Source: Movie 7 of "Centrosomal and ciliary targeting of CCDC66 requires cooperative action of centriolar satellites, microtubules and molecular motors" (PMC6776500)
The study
The authors use live imaging, photobleaching and particle tracking in cultured human cells to study how CCDC66, a protein of centrosomes, cilia, microtubules and centriolar satellites (small granules without a membrane that cluster around the centrosome), is distributed, and how satellites behave.

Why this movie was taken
It shows satellites and microtubules together in living, untreated RPE1 cells (human retinal pigment epithelium) stably expressing GFP-CCDC66. Left panel: GFP-CCDC66 in green, microtubules labelled with the dye SiR-tubulin in red. Right panel: microtubules in grey, with circles that appear to mark positions of selected satellites and build up over time, coloured from red to yellow, apparently by time. Cyan crosses are not explained; they may mark the centrosome. The printed clock runs from 0 to about 898 s over 60 frames, so about 15 s per frame. There is a scale bar, but its length is not given.

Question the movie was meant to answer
How do CCDC66-positive satellites move over time, if at all, and how do their positions and paths relate to the microtubules?

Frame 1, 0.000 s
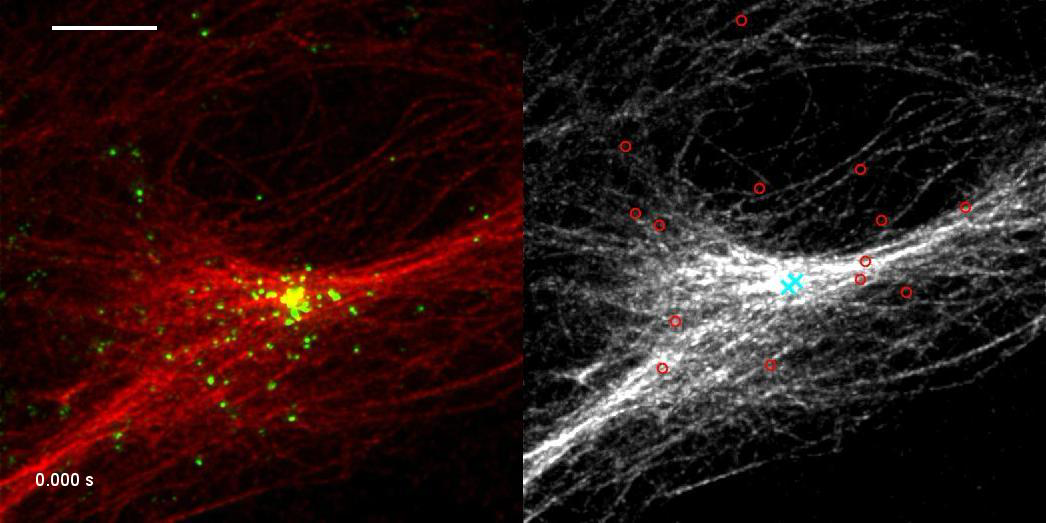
The RPE1 cell is in interphase, with its microtubules spread through the cytoplasm rather than built into a spindle. SiR-tubulin shows them densest in a hub beside a sparsely crossed oval that is probably the nucleus, with thick bundles running from the hub into the cell's extensions. GFP-CCDC66 is brightest in a compact cluster at this hub, where the paired crosses lie, so this is very probably the centrosome. The cluster likely merges CCDC66 on the centrosome itself with tightly packed satellites, while separate granules thin out toward the periphery.

In other work, satellites are protein assemblies scaffolded by PCM1 that carry centrosome and cilium components, and dynein drives at least part of their movement toward the centrosome (PMC5219025). Transport inward, outward movement, diffusion and tethering could together maintain this gathered yet scattered distribution.

The movie asks which of these motions individual satellites make. Most of the 14 circles pick out GFP granules away from the crowded hub, some over bundles and others where filaments are sparse, but five mark places where no clear granule lies at this moment. Overlap in one image cannot prove attachment. A single time point shows no movement, and at 15 s per frame, brief motor-driven runs could be missed or appear as jumps.

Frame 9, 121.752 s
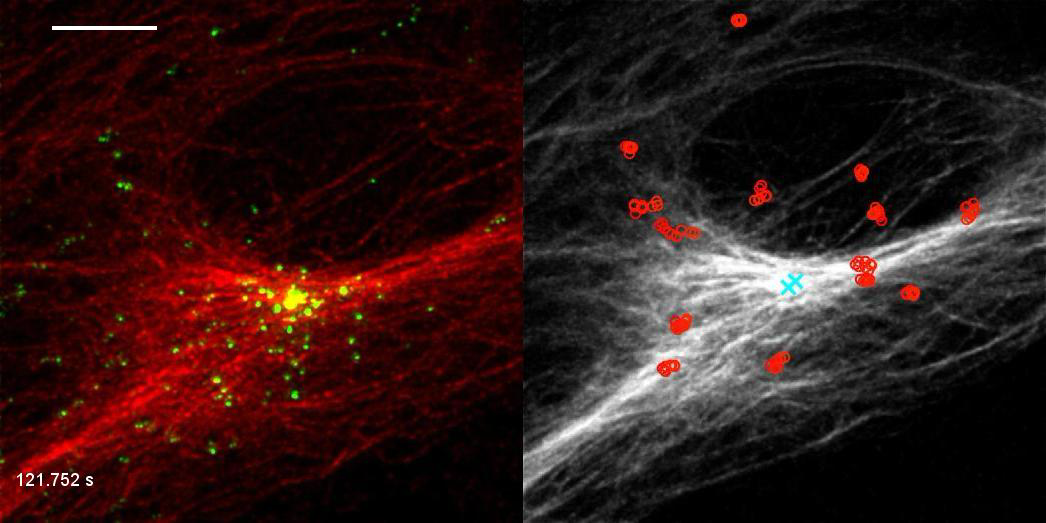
Over these two minutes most satellites with a circle on them jiggle within small neighbourhoods rather than travelling steadily, as their circles pile into compact clumps. That fits diffusion in crowded cytoplasm or loose tethering, probably interrupted by short pulls in opposing directions. Confinement occurs both beside dense bundles and near the sparse nuclear region, so lying near microtubules does not by itself mean directed transport.

One satellite beside the nucleus differs: it comes about a third of a scale bar closer to the centrosome, roughly along the local filaments, with the longest steps after about 76 s. Dynein could produce such an inward, intermittent run, but a single track without motor perturbation cannot show it. Another, below the hub, edges inward late, by about a tenth of a scale bar. A neighbouring track beside the runner also shifts, but no GFP granule lies beneath most of its circles, so I do not count it as satellite movement.

The central CCDC66 cluster keeps its place while surrounding granules rearrange, suggesting that the gathered pattern is maintained amid local movement. The main bundles also persist; the smoother filaments in the tracking panel probably reflect frame averaging, not microtubule remodelling.

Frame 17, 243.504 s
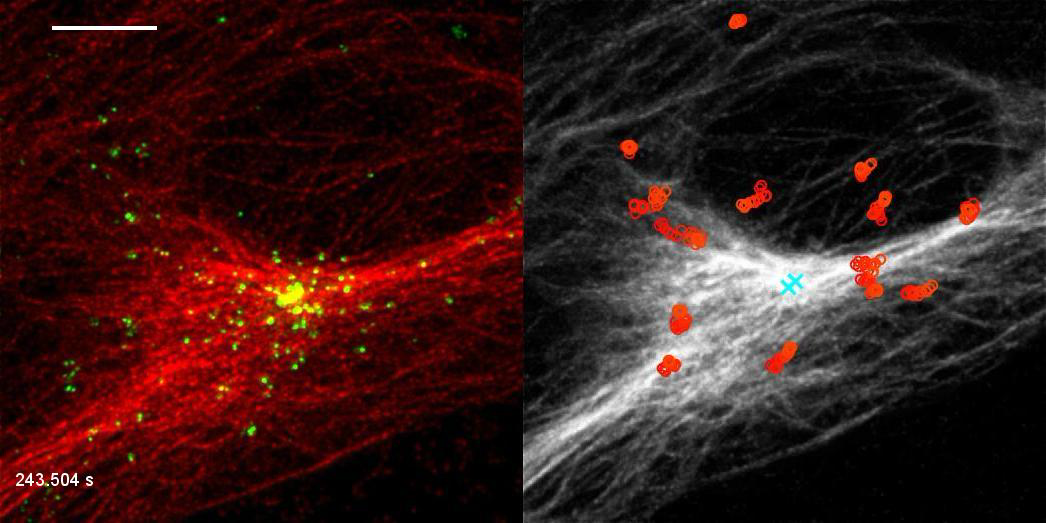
Most tracked satellites are still confined, but several now make short excursions in different directions, so inward transport alone cannot explain their motion. On the far side of the centrosome, two satellites creep outward along the general run of the filaments, the more distant by about a fifth of a scale bar. Near the lower nuclear margin, one satellite hops sideways between about 137 and 167 s and then lingers. Another over the nucleus moves outward by about 228 s but is back by 244 s.

Below the hub, a different satellite comes closer to the centrosome, but the microtubules around it shift in nearly the same direction and could account for about half of this. The network is therefore moving as well as its passengers, though the differing directions and times of the other excursions mean one common drift cannot explain them all.

The satellite that ran inward earlier comes nearest the hub at about 137 s and steps back by 152 s. After 167 s no GFP granule lies beneath its circles, so whether it stalled or moved on is unknown.

Kinesins, dynein, diffusion and bending microtubules could all contribute to such small displacements. The central CCDC66 cluster persists, so neither direction of local traffic noticeably alters the gathered distribution over this interval.

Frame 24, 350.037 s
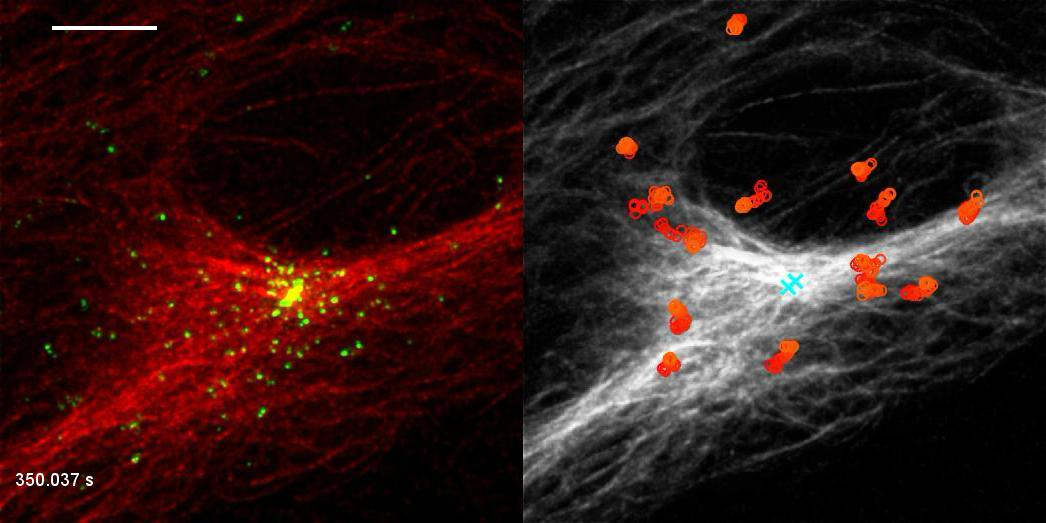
Earlier excursions now reverse or pause, so they look episodic rather than like continuous journeys. Beyond the hub, the nearer of the two outward movers turns back and by about 320 s is almost a fifth of a scale bar closer to the centrosome; the more distant one also slips back, though the microtubules around it shift that way too. The satellite that drifted inward from below the hub settles near its furthest point. Tethering, local crowding or balanced opposing motors could each hold it there.

One satellite on the thick bundle running past the nucleus, confined until now, shifts outward along that bundle by about 304 to 320 s, covering about a fifth of a scale bar, and stays displaced. The bundle as a whole moves slightly the other way lengthwise, so a kinesin-driven step is possible; a single microtubule sliding within the bundle remains an alternative. The circles of the satellite that first ran inward still gather in one patch, but no GFP granule lies beneath them, so they do not show it pausing.

The microtubules themselves rearrange: strands between nucleus and hub separate and the main bundles become less sharply defined, although a focus change may contribute. Satellites therefore remain largely confined on a moving network, while the central CCDC66 cluster changes outline but stays at the hub.

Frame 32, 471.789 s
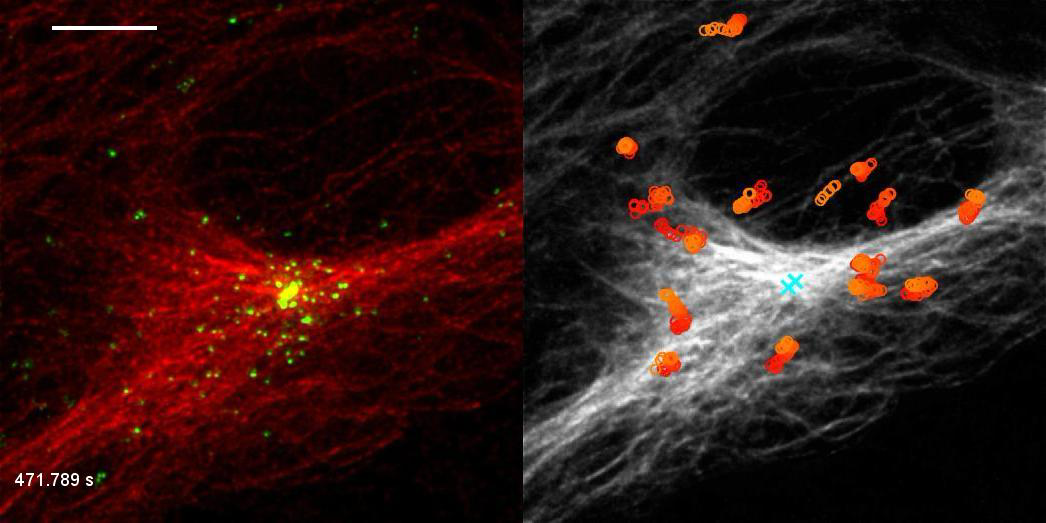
One satellite now makes the clearest inward run so far. Over the nucleus, a granule that had hovered around one spot crosses nearly a quarter of a scale bar between 396 and 411 s, slows, and has come almost half a scale bar by 472 s, moving roughly parallel to the sparse microtubules there. A dynein-driven run is plausible at this abruptness, though sideways movement of its filament could also carry it. A new set of circles marks this run, but the granule is the one already followed nearby, so it neither assembled nor newly entered focus.

Beyond the nucleus, circles spread sideways from about 396 s, yet the GFP granule there hardly moves. That track's earliest circles match where the granule has been only since about 258 s. Tracks that start late or skip frames thus seem to be drawn too early, so the granules themselves must date the movements.

The more distant mover beyond the hub backtracks further than the microtubules around it shift, which favours reversible wandering or opposing motors over permanent capture at its furthest point. The strands crossing the nuclear region bend and shift, so the tracks themselves are moving. The central CCDC66 cluster stays at the hub, so these individual runs leave the gathered pattern intact.

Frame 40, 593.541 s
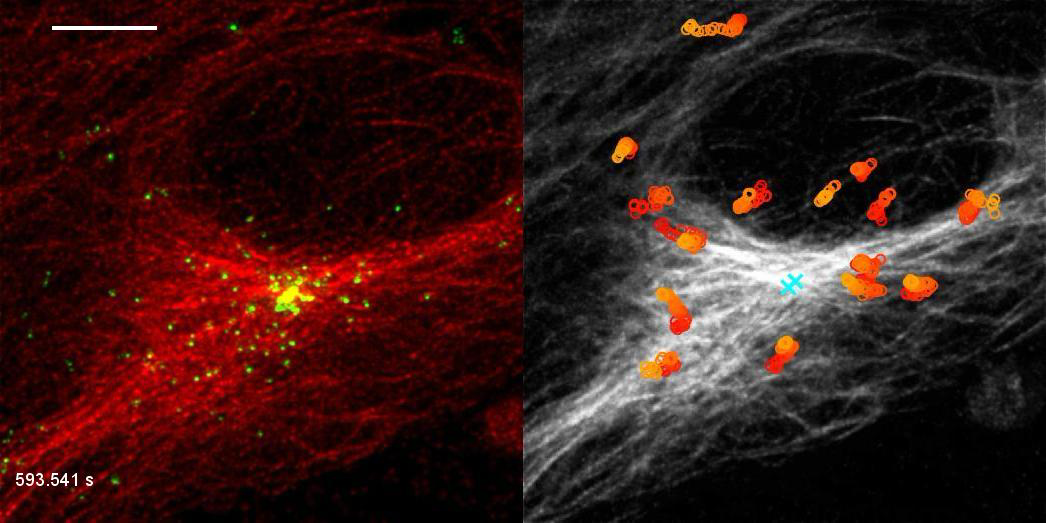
Satellites start fresh excursions, mostly away from the centrosome, while the latest inward mover now pauses, so each alternates between confinement and short displacement on its own schedule. By about 517 s the satellite on the bundle past the nucleus steps further outward and lingers, and by about 548 s another below the hub creeps outward roughly along the thick bundle there. Both follow the local filaments, which fits kinesin-driven movement; the bundle past the nucleus hardly shifts meanwhile, so its bulk sliding is not the likely carrier. Near the lower nuclear margin, another satellite hops about a fifth of a scale bar outward between 472 and 502 s and stays there.

Over the nuclear region, the inward runner stalls well short of the hub, so its run was no delivery to the centrosome. The satellite beyond the nucleus remains confined, although its circles go on spreading ahead of it. Beyond the hub, the two satellites that had backtracked mostly linger.

At the hub, the CCDC66 cluster changes outline as granules crowd against its edge. Satellites may be docking there, but overlap in the image cannot distinguish that from passing neighbours. Grainier microtubules more likely reflect focus or noise than disassembly, since the main bundles persist and overall tubulin signal does not fall.

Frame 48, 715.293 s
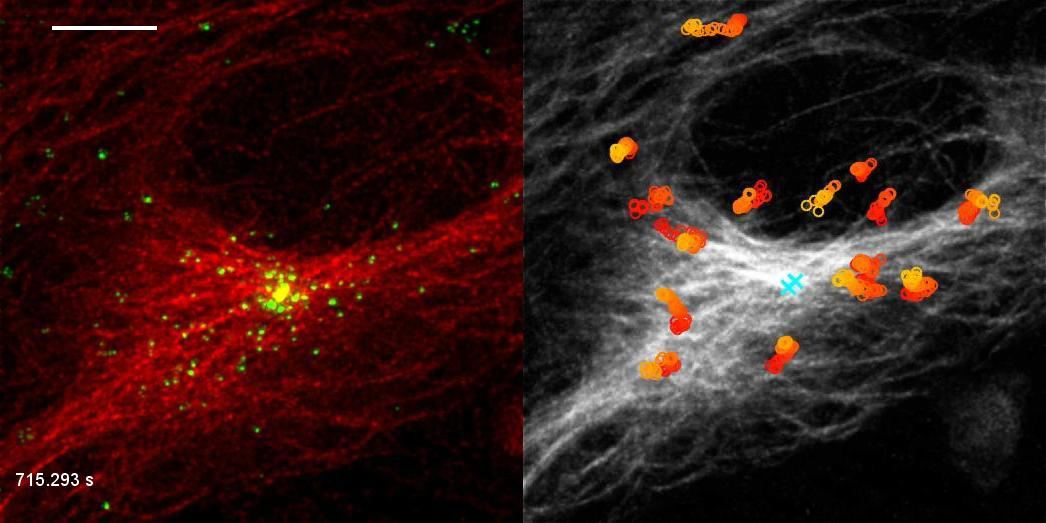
Satellites pinned for minutes can set off late. Beyond the nucleus, one held in place since about 258 s travels sideways from about 624 s and covers a fifth of a scale bar by 715 s, while its distance from the centrosome barely changes. Distant satellites can therefore move without being delivered inward, though the microtubules around it shift the same way and may carry it part of the distance. Near the lower nuclear margin, the satellite that hopped outward comes back toward the hub between about 639 and 715 s, so that excursion was reversible if the granule seen returning is the same one.

The inward runner over the nucleus stays stalled; its circles jump toward the hub at about 700 s, but its granule has not moved. Beyond the hub, the more distant satellite edges outward and drops back by 700 s. The network and the CCDC66 core also slide together by almost a tenth of a scale bar, so slow drifts in that shared direction need not be transport along filaments.

At the centrosome, the CCDC66 core persists while granules around its edge become more distinct. Edge granules thus seem to rearrange rather than fuse permanently, though overlap still hides true docking. Microtubules look sharper again, which fits focus or image noise as the source of their earlier graininess.

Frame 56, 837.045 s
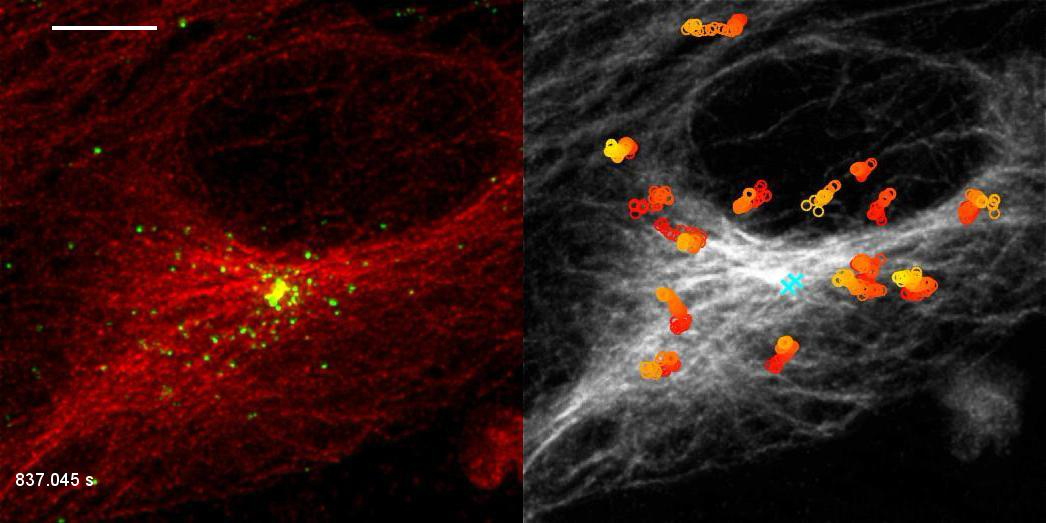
The inward runner over the nucleus moves again after stalling for more than four minutes. Its granule comes about a fifth of a scale bar closer to the hub by 837 s, with a sideways step on the way, and is still short of it. Its stall was therefore a pause; dynein re-engaging on a filament could explain the advance, but the sideways step also fits diffusion or a swinging microtubule. The satellite beyond the nucleus goes on sideways until about 822 s.

The two satellites whose circles still accumulate, one at the nuclear flank and one beyond the centrosome, creep outward and inward respectively relative to the crosses. Both actually shift in the same overall direction, much as the microtubules around them do, and the CCDC66 core has been sliding that way too. Carriage by the moving network, or drift of the whole cell, explains most of this better than two opposing motor runs.

The CCDC66 core again changes outline without leaving the hub, while granules reshuffle around it. Microtubules along the nuclear rim stand out more clearly, through rearrangement or a focus shift. Outside the cell, a rounded tubulin-labelled body nearly vanishes around 745 s and returns by 776 s with a new shape, so it is probably a loose body passing through focus, possibly a blebbing cell, without visibly disturbing the satellites.

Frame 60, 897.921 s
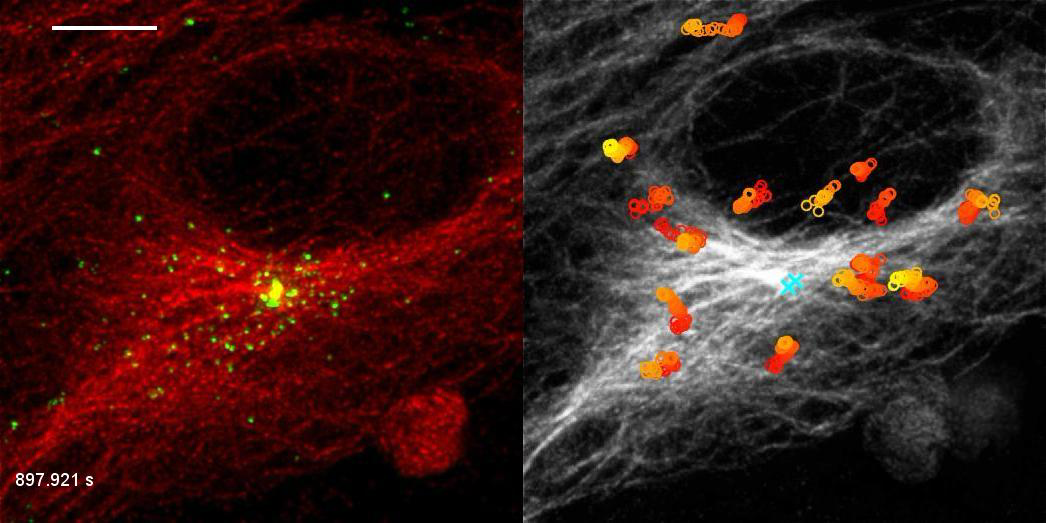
Most satellites end the movie as they spent most of it, held locally. Just beyond the centrosome, a small group of CCDC66 granules keeps nearly the same arrangement for the whole minute, which suggests shared tethering or crowding. Of the two tracks still growing, the one at the nuclear flank barely spreads, while the one beyond the centrosome takes a small step at about 883 s that runs sideways, leaving its distance from the centrosome almost unchanged.

One satellite probably moved much faster. A granule at the lower nuclear margin disappears between 852 and 867 s as one of similar brightness appears about a third of a scale bar further over the nucleus, then stays there. This is probably the satellite that hopped outward in this region around 500 s and later returned, since a granule can be followed here throughout. A rapid outward motor run could explain the step, but two granules changing focus cannot be ruled out.

The CCDC66 core persists, so scattered, two-way movements coexist with a stable centrosomal accumulation. Motor or microtubule perturbation would be needed to separate transport from diffusion.

The rounded body outside also travels about two thirds of a scale bar toward the cell edge in 45 s and rounds up, so a mobile bleb or cell fragment is plausible; its two images in the tracking panel support frame averaging.

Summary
In this interphase RPE1 cell, CCDC66 granules gather around a bright centrosomal core at the microtubule hub and thin out toward the periphery. During the first 122 s most followed satellites jiggle locally, while one beside the nucleus comes about a third of a scale bar closer to the hub. By 244 s others make short excursions outward, inward or sideways, and some then reverse. A satellite over the nucleus makes the clearest inward run: it crosses nearly a quarter of a scale bar between 396 and 411 s, stalls by about 487 s, and advances again between about 731 and 837 s without being seen to reach the hub. Others step outward, one on a bundle at about 304 to 320 s and again at 517 s. One beyond the nucleus travels sideways from about 624 to 822 s.

Microtubules bend and regroup meanwhile, and the network as a whole shifts. Diffusion, tethering, opposing motors and moving filaments could together produce this mixture. The CCDC66 core persists and changes shape.

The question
The movie answers this partly. CCDC66-positive satellites do move, mostly within small neighbourhoods, with occasional short excursions in several directions and no dominant flow into the centrosome. The inward run over the nucleus (GFP panel, 396 to 472 s) and the outward steps on the bundle (by 320 and 517 s) follow local filaments; the sideways traveller and many confined satellites show that proximity neither guarantees nor proves transport. The slow late drifts of the two tracks that grow to the end mostly match movement of the microtubules around them.

The circles must be read with caution. About half the tracks fit GFP granules only if their circles are moved later, by up to about 23 frames, as if late-starting or interrupted tracks had been drawn without their missing frames. They show where satellites went, but not reliably when, or over which filaments at that time; an early end to a track need not mean the satellite stopped. Selected tracks, 15 s sampling, averaged filaments and panels at slightly different scales also prevent this movie from separating motors from diffusion or moving microtubules.

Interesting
1. The CCDC66 core shifts by about a fifth of the scale bar between 0 and 898 s, while the crosses stay fixed. The hub microtubules shift with it and the lower nuclear margin also moves upward with it, so cell or stage drift probably contributes more than the centrosome moving alone. I am confident of the shift, less so of its cause. A centriole marker with nuclear and substrate references would test it.

2. A satellite at the lower nuclear margin seems to shuttle: it hops outward between 472 and 502 s, comes back by about 715 s, and a granule there jumps a third of a scale bar outward between 852 and 867 s. Alternating motors could do this, or neighbouring granules could be confused or change focus. Confidence is moderate for each hop, lower that it is one satellite. Rapid volumetric imaging, with dynein or kinesin inhibition and microtubule depolymerisation, would distinguish them.

3. A rounded tubulin-labelled body appears outside the cell by 563 s, nearly vanishes around 745 s, returns by 776 s and lies at the cell edge by 898 s. It could be a bleb, fragment or loose blebbing cell moving through focus; its presence is clear, its identity is not. Membrane and DNA labels, a wider field and a death marker would test this.

